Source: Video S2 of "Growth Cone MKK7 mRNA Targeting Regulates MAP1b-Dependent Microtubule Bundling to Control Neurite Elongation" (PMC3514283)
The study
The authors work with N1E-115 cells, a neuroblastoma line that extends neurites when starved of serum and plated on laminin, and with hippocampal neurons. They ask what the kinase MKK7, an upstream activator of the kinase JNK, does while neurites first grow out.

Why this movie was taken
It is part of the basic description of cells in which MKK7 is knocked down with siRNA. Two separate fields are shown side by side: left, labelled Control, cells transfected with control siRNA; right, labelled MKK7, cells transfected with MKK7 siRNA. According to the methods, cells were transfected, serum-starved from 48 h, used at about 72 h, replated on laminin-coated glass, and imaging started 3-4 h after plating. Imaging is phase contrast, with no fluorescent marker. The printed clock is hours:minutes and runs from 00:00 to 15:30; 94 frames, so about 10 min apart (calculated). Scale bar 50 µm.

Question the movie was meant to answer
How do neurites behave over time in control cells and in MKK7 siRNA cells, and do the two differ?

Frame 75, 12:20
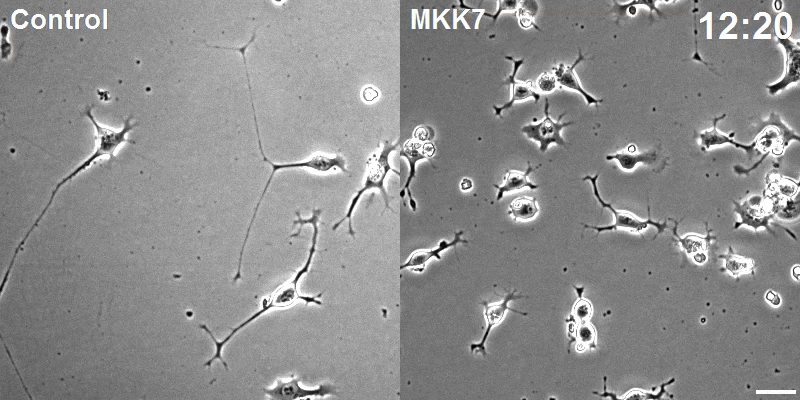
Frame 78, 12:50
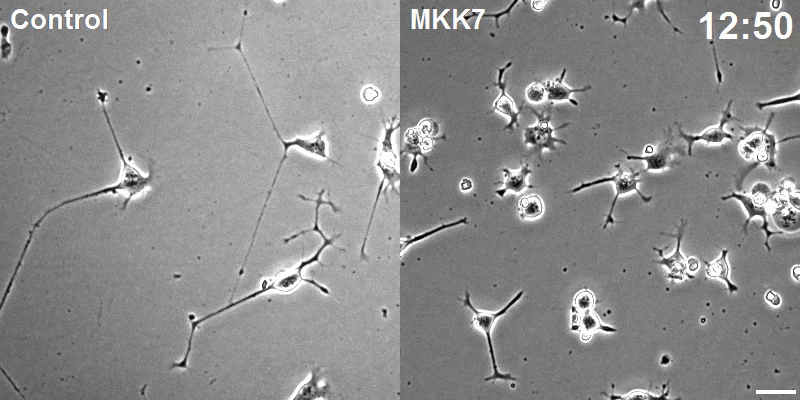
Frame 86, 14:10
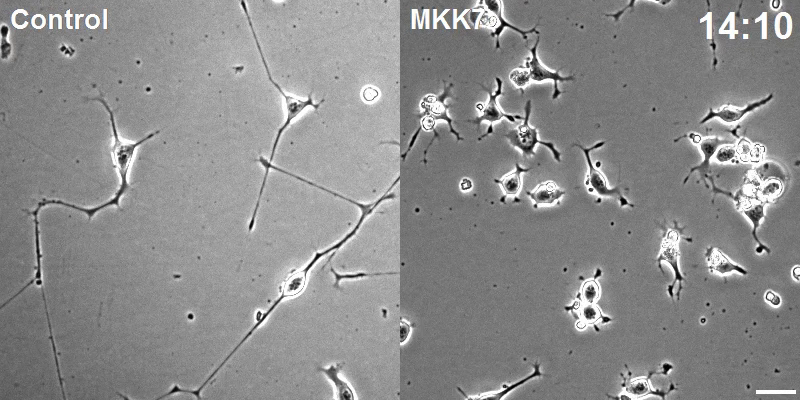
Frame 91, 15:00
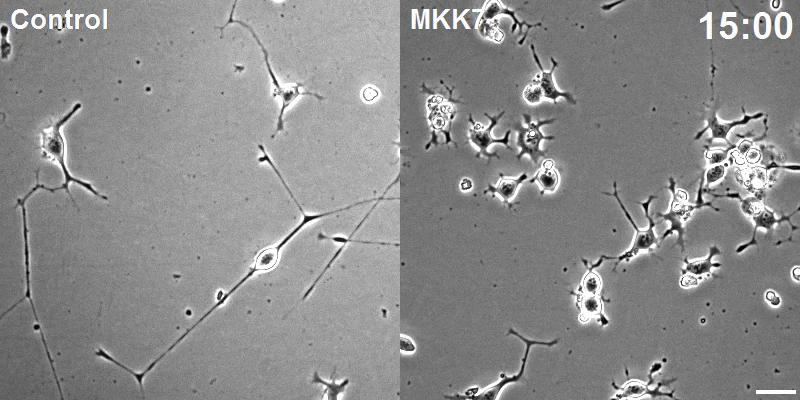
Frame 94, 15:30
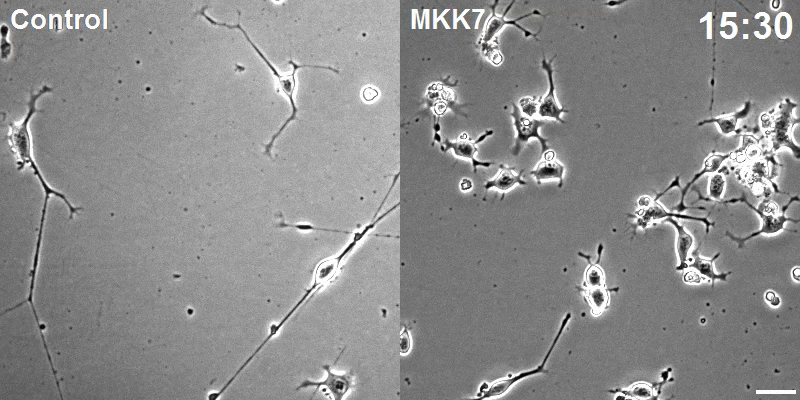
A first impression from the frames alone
Soma movement appears to convert branches into primary neurites and back again. Seen: the upper control cell's soma closes on its fork and sits in it by about 14:00, so two branches of one neurite become opposite neurites leaving the soma, with no new initiation. In the left-edge cell the reverse seems to occur: at 15:00 the long shaft and a new process leave the soma region separately, and by 15:30 both meet at a node on a common stem with the soma drawn away. Established: neurites under tension can shift branch points, and somata can translocate into processes. Inference: branch number and primary neurite number are partly set by where the soma sits in a tensed arbor, so static scoring in control or knockdown cells could mistake translocation for branching or sprouting.

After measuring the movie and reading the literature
Moving cell bodies turn branches into separate neurites
In two control neuron-like cells the cell body and a fork in its neurite closed on each other until two branches became separate neurites, and in one knockdown cell a departing cell body did the opposite.

What could not be tested comes first: no force was measured or blocked, events were not counted systematically, and 10-min phase contrast cannot exclude some zippering of neighbouring shafts. The cause, the frequency and any effect of MKK7 or DLK are therefore open.

A neurite that forks away from the cell body counts as one neurite with two branches. If the cell body reaches the fork, the same processes count as two neurites. The first reader proposed that this happens in control cells and also runs backwards.

The forward change is real. In the upper control cell the soma-fork distance falls from 90 µm (frame 64) to 37 (78) and 28 (83), and by 84-85 the fork is at the soma edge with the branches leaving separately. Both shafts are present in every frame 78-86. Along the starting stem the soma did most of the closing, about 52 µm against 12 µm for the fork, but both also moved up the field, the distance rose at first (76 to 90 µm), and the fork outran the soma in some intervals. The change is also brief: the lower neurite collapses by frame 90 and regrows. A Video S5 control cell repeats it, with the fork at fixed debris and the soma travelling about 63 µm, although one branch shortens meanwhile. A third approach was lost before completion. So 2 of 3 followed approaches completed.

The reader's reverse example fails. In the left-edge cell the node exists by frame 89, and the second process grows from a foot at the stem-shaft angle at 87-88: a new branch on a vacated neurite base. A better reverse case is in Video S9: a DLK siRNA cell with two separate bases at frame 24 has them as branches of one stem by frame 40, soma-node about 48 µm. That is 1 of 2 candidates, a knockdown cell; no control cell, and no single cell, was seen going back. The MKK7 frames viewed hold few long forks, so they do not test absence.

Fig 4 and Fig S4 and the passages read do not describe this; the paper scores total outgrowth and neurite lifetime, which relabelling would not distort. Figs 5, 7, S8 and S13 were not opened. The nearest opened paper describes cell bodies advancing in interneurons with branched leading processes. Two processes becoming branches of one stem is textbook for granule and sensory neurons (background knowledge, not opened). I rate this a modest new case of a known kind, useful as a caution for static counts.

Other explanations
1. Retraction of a branch plus an independent sprout. Against, forward case: both shafts present in all consecutive frames 78-86. For: it does describe the lower neurite's later stub and regrowth (frames 90-94), and in S5 one branch shortens while a new process sprouts. 0.04 for the Video S2 conversion, 0.15 as a contributor in S5.

2. New side branch on a vacated base (left-edge cell). For: foot at 87-88, branch at 89-90. Against: 10-min spacing hides the birth. 0.85 for that cell.

3. Crossing of two processes. Against: the fork moves as a unit with both branches for over 3 h. A real crossing with another cell's neurite appears lower down at 85-86 and separates at 87-88. 0.03.

4. Zippering of adjacent shafts with the soma passive. For: the fork moves; in S9 the two bases meet at the trailing corner before a stem appears. Against: in S5 the fork stays at fixed debris while the soma moves about 63 µm. 0.25 as contributor, 0.05 alone for the forward cases, 0.15 alone for the S9 reverse.

5. Drift or spliced frames. Against: frame differences show no jump, a fixed fleck stays put in frames 74-80. The phase-correlation test failed, so this rests on fixed debris. 0.01.

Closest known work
PMC7642122 (opened by keyword) is the nearest opened paper: migrating cortical interneurons extend and retract leading process branches and move the cell body forward in the selected direction; JNK inhibition disturbs both. Same: cell body advance in a cell with a branched process. Differs: primary migrating interneurons; the passages read do not treat branches becoming primary neurites.
PMC11790904 (not opened, abstract start only): leading process extension raises membrane tension and is linked to somal translocation. A candidate driver.
Background knowledge, not opened: cerebellar granule cells leaving a T-shaped axon as the soma descends, and sensory neurons going from bipolar to pseudounipolar, both turning two processes into branches of one stem; neurite tension shifting branch points. Searches 31, 32 and 34 returned no open paper for these, so they are leads.
Left as new: only the demonstration in single N1E-115 cells during early outgrowth (2 forward, 1 reverse) and the caution for static counting.

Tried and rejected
Phase-correlation drift test gave jumps up to 25 px and was discarded; fixed flecks used instead. The snapped 5 µm value at frame 84, and the 21 µm fork step into it, withdrawn as a snapping error. The reader's left-edge reverse example rejected as a new branch. Early control cell kept only as partial. S5 rescue cell (frames 82-130) looked at for a repeat and not counted: mostly a shaft shortening and regrowing. S9 control panel sampled every 5 frames, too coarse to score. Control against MKK7 knockdown not compared.

